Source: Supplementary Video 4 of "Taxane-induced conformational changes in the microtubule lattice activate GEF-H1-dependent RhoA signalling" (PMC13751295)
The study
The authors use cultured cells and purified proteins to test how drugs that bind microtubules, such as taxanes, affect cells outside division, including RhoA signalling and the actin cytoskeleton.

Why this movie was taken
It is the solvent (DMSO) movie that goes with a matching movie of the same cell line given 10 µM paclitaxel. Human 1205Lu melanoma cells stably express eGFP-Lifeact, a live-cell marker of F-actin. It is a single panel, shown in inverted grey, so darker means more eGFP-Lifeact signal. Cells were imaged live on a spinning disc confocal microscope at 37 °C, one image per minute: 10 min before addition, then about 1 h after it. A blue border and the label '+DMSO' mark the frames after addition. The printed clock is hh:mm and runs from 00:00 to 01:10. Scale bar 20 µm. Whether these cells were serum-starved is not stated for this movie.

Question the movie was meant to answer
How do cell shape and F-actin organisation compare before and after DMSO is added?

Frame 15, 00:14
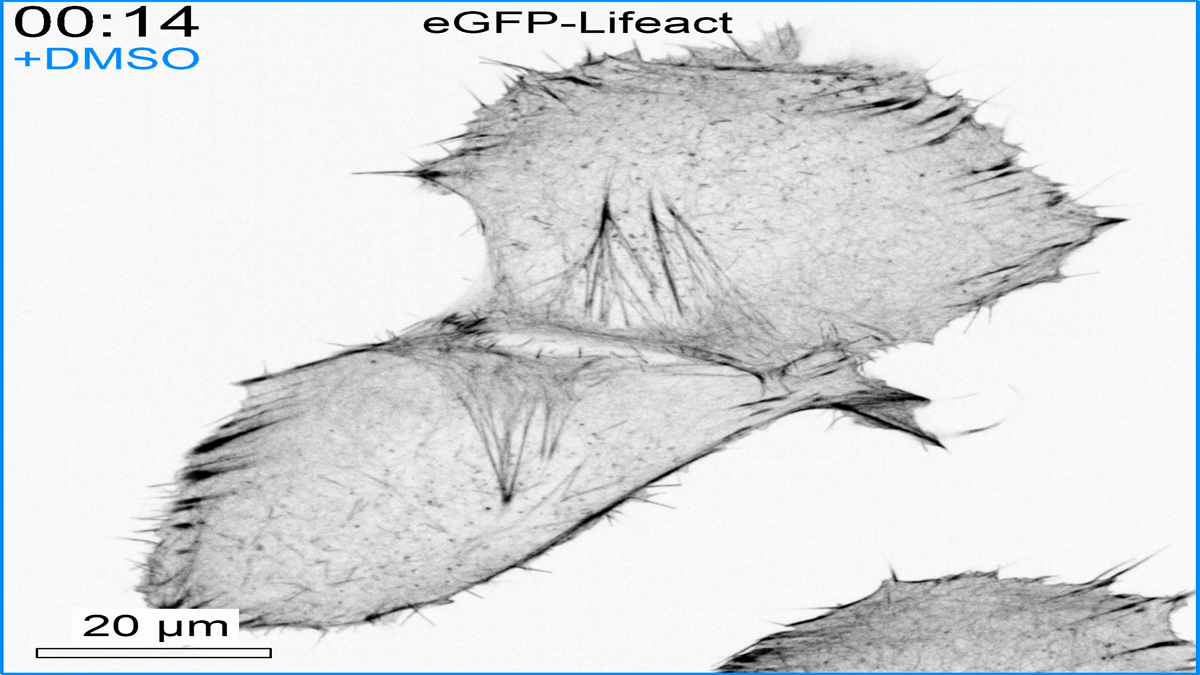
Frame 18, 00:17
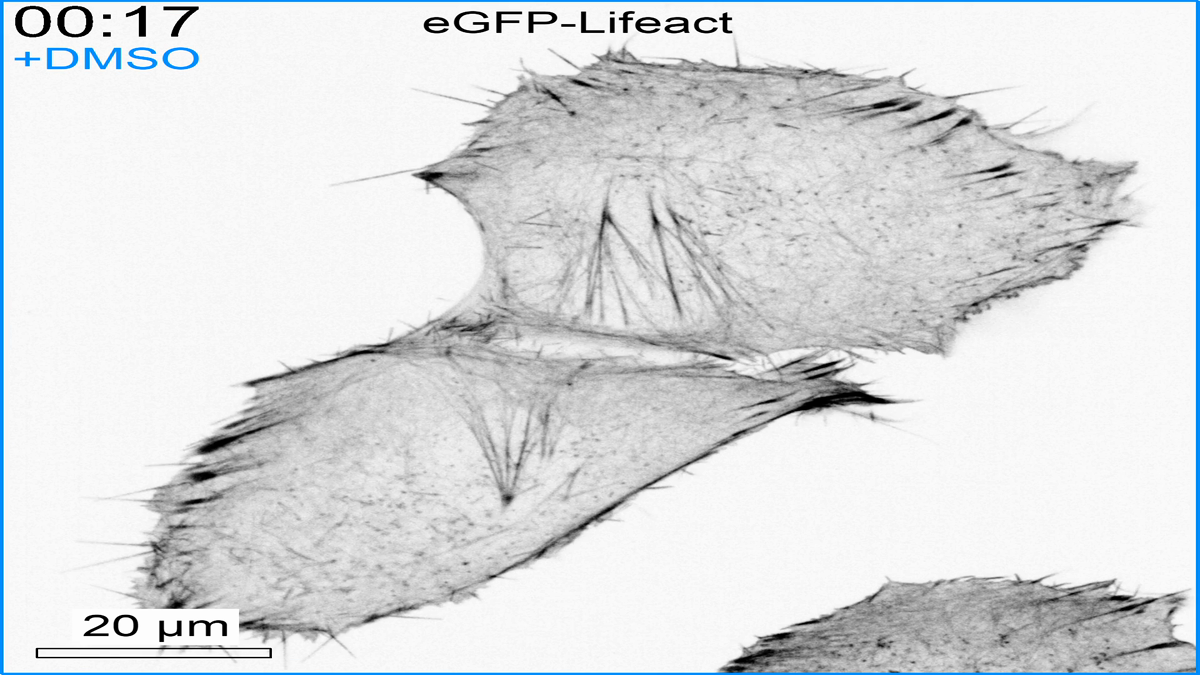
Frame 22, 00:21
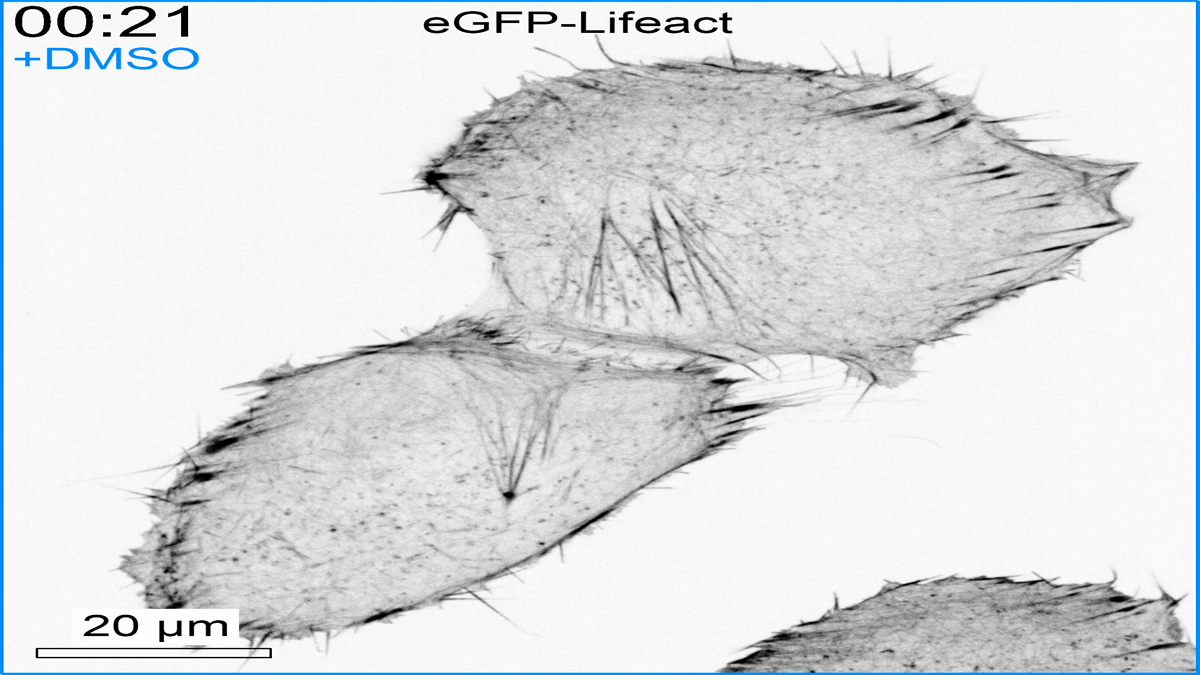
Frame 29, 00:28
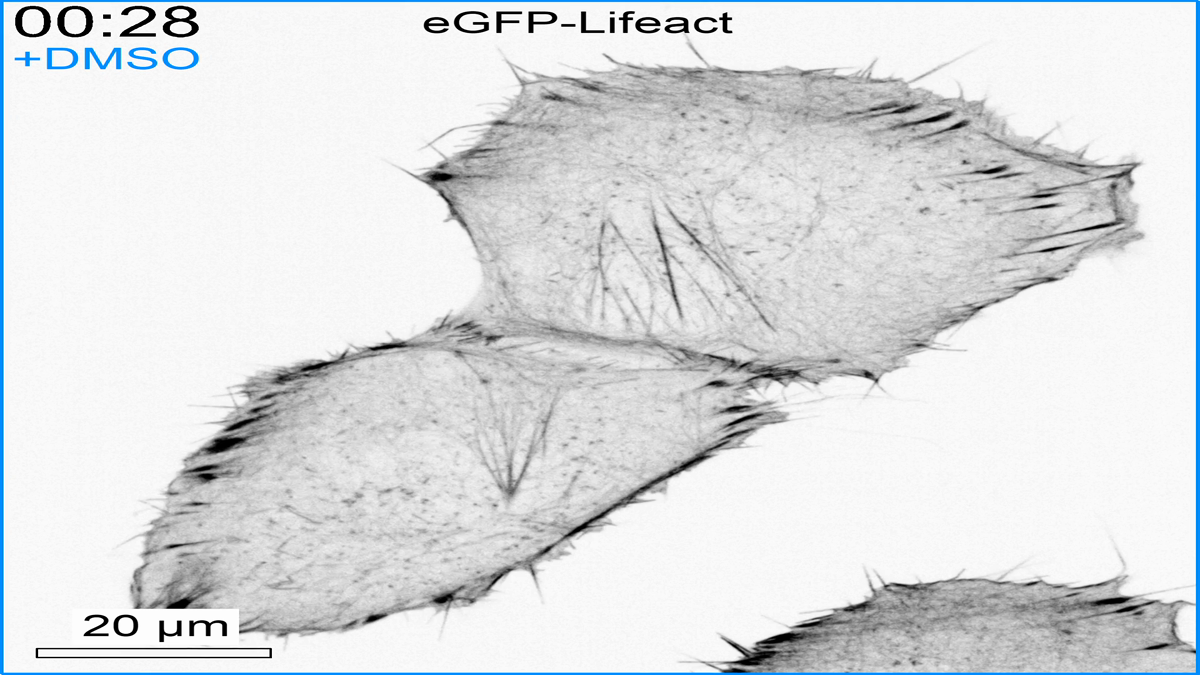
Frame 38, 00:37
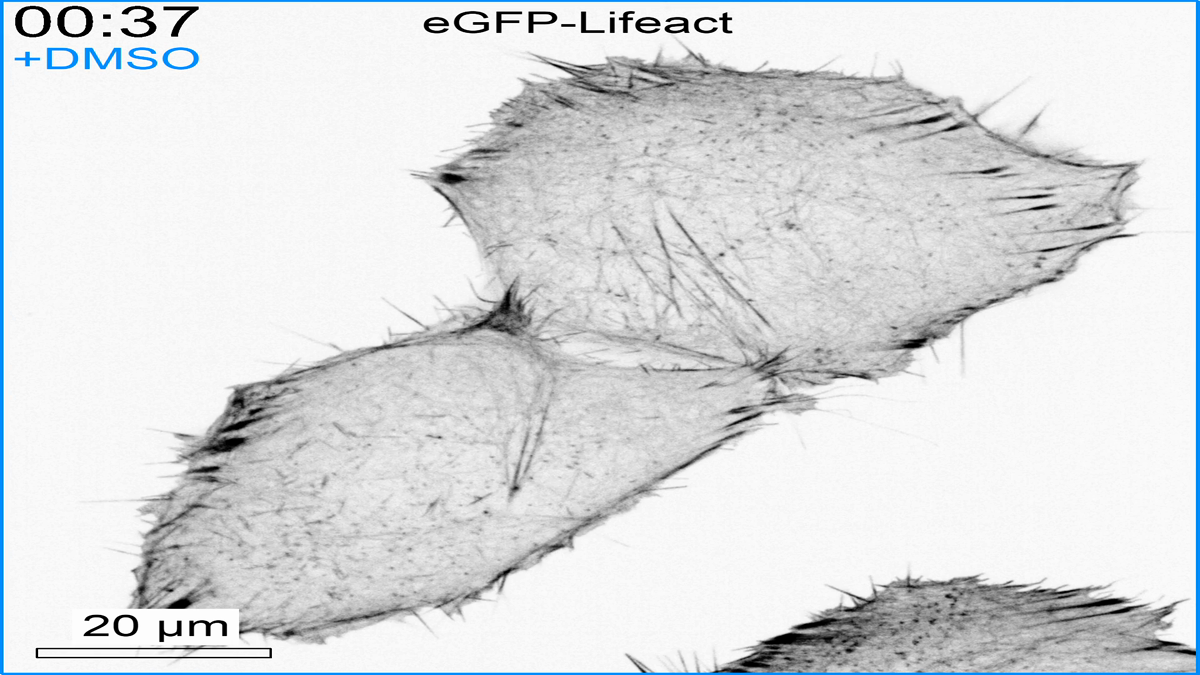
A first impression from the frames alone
A transient star of fine actin strands, then a faint closed ring, in the middle of the upper cell. Seen: at 00:26 fine F-actin strands radiate from a small node in a region that was plain meshwork and puncta at 00:24. At 00:28 a thin, nearly closed ring, very roughly 8-10 µm across, lies there with a paler interior, and by 00:30 it has mostly dissolved. The notes do not mention it. Established: cells can make transient actin asters, circular dorsal ruffles, ventral actin waves and perinuclear actin rims. Inference: this may be a small expanding actin wave, or a brief perinuclear rim, since the place is about where a nucleus could lie. It comes during contact rebuilding, perhaps by coincidence. It shows interior actin organising on a minute scale without any edge event.

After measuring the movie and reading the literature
Brief pair of actin arcs mid-cell
In one solvent-treated melanoma cell, fine actin threads gathered once into two facing arcs about 9 µm apart in the middle of the cell for about four to five minutes, apparently from a small star, but they did not close into a ring or spread like a wave.

The centre of the upper cell does reorganise briefly, but the closed ring is not there. What survives is one event in one of four 1205Lu cells measured: two thin facing arcs about 9.4 µm apart.

First, what counts against it. The star at 00:26 is visible to the eye, yet both generic star detectors failed to single it out. The arcs were scored after being seen. They did not recur in 24 cell-frames of the matching 1205Lu movie. No nuclear marker or z-stack exists to fix the plane.

By eye, plain meshwork at 00:24 gives way to a node with fine arms at 00:26, and two facing arcs from 00:27 to 00:30. The right arc is gone at 00:31, and the left fades beside the internal fan. In a test that requires both sides at once, those four frames are the highest of 71. The best two, 1.71 and 1.20, exceed every value in a neighbouring region (maximum 1.11), the lower cell (0.98) and both cells of Video 3 (0.80); the other two do not. The meshwork is almost wholly replaced each minute, so chance alone is unlikely to hold arcs in place.

The sides stand out while top and bottom do not. The right arc moves less than 1 µm, slightly inward, which argues against an expanding wave or dorsal ruffle. A calcium-driven perinuclear rim usually reverses within about two minutes with loss of cortical actin; that fits poorly. Actin lying against a nucleus, perhaps with a small height change, remains open: upper-cell signal dips as the arcs appear, although the lower cell stays sharp.

A second star appears by eye near the same place at 00:37-00:41, becomes linked to the fan and shrinks toward it. Video 3 shows a similar interior node. I infer ordinary transient bundling of meshwork, about 65% likely. The cause, the plane, and whether the star became the arc are untested.

The passages read in the source paper do not mention it; they report no striking difference with DMSO. No figures were available and the peer-review file was unreadable. The nearest work I opened describes stars of about 5 µm in untreated HeLa cells. What is left as new is the cell type and a single pair of open arcs, which is little.

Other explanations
1) Actin against a nucleus or bulky organelle, or a small height change bringing it into plane (about 20%). For: central place, pallor outlasting the arcs, upper-cell and corner-cell dips. Against: lower cell steady, fan unchanged (frame-to-frame correlation 0.75-0.81). Deciding test (z-stack, nuclear marker) cannot be run.
2) Chance alignment of meshwork (about 8%). For: post hoc score, star detectors negative, frames 28 and 31 within the control maximum. Against: frames 28-31 are the four highest of 71 in sequence and 29-30 exceed all controls, while meshwork correlation is only 0.03-0.24 per minute.
3) INF2/calcium perinuclear rim (about 5%). For: transient. Against: the published reset reverses within about two minutes with cortical actin loss; here open arcs last longer, without a comparable cell-wide loss. No calcium or nuclear marker.
4) Expanding wave or dorsal ruffle (about 2%). Against: no outward movement, no dense front.
5) RhoA/GEF-H1 contraction pulse: possible cause, not a separate structure; flow cannot be measured at 1 min.
6) Effect of DMSO: cannot be tested on one event, 15 min after addition.

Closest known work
NEAREST, opened: PMC5316839 (passages). Same: Lifeact, adherent cells, several-µm actin stars without drug. Differs: HeLa soon after plating, super-resolution over <=5 min, Arp2/3 tested; its ring-like vortices are ~0.5 µm, about 20 times smaller than this 9.4 µm spacing. Left as new: one melanoma cell, and one pair of open facing arcs, of unknown meaning.
Opened: PMC5708734 (passages), sub-micron actin clusters as meshwork nodes; far smaller. PMC5140269 (passages), calcium actin reset with perinuclear ring; global and faster.
Not opened (abstracts only): PMC12868199 perinuclear rim; PMC7710677 GEF-H1 contraction pulses; PMC4370635 expanding ventral rosettes in MDA-MB-231; PMC3206032 adhesive waves; PMC11076292 interphase mitochondrial actin wave.

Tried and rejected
Closed ring: rejected, and the rescaled ring score does not separate the event well. Expanding wave: rejected. Field-wide defocus or drift: rejected; local height change not rejected. Star detectors: fan-dominated, ranked other frames higher, arm count below null mean. Flow to the node: not measurable. Failed script rewritten. Added on review: facing-arcs test with control region, lower cell and Video 3. The first version's suggestion of a 12-15 min recurrence is withdrawn.

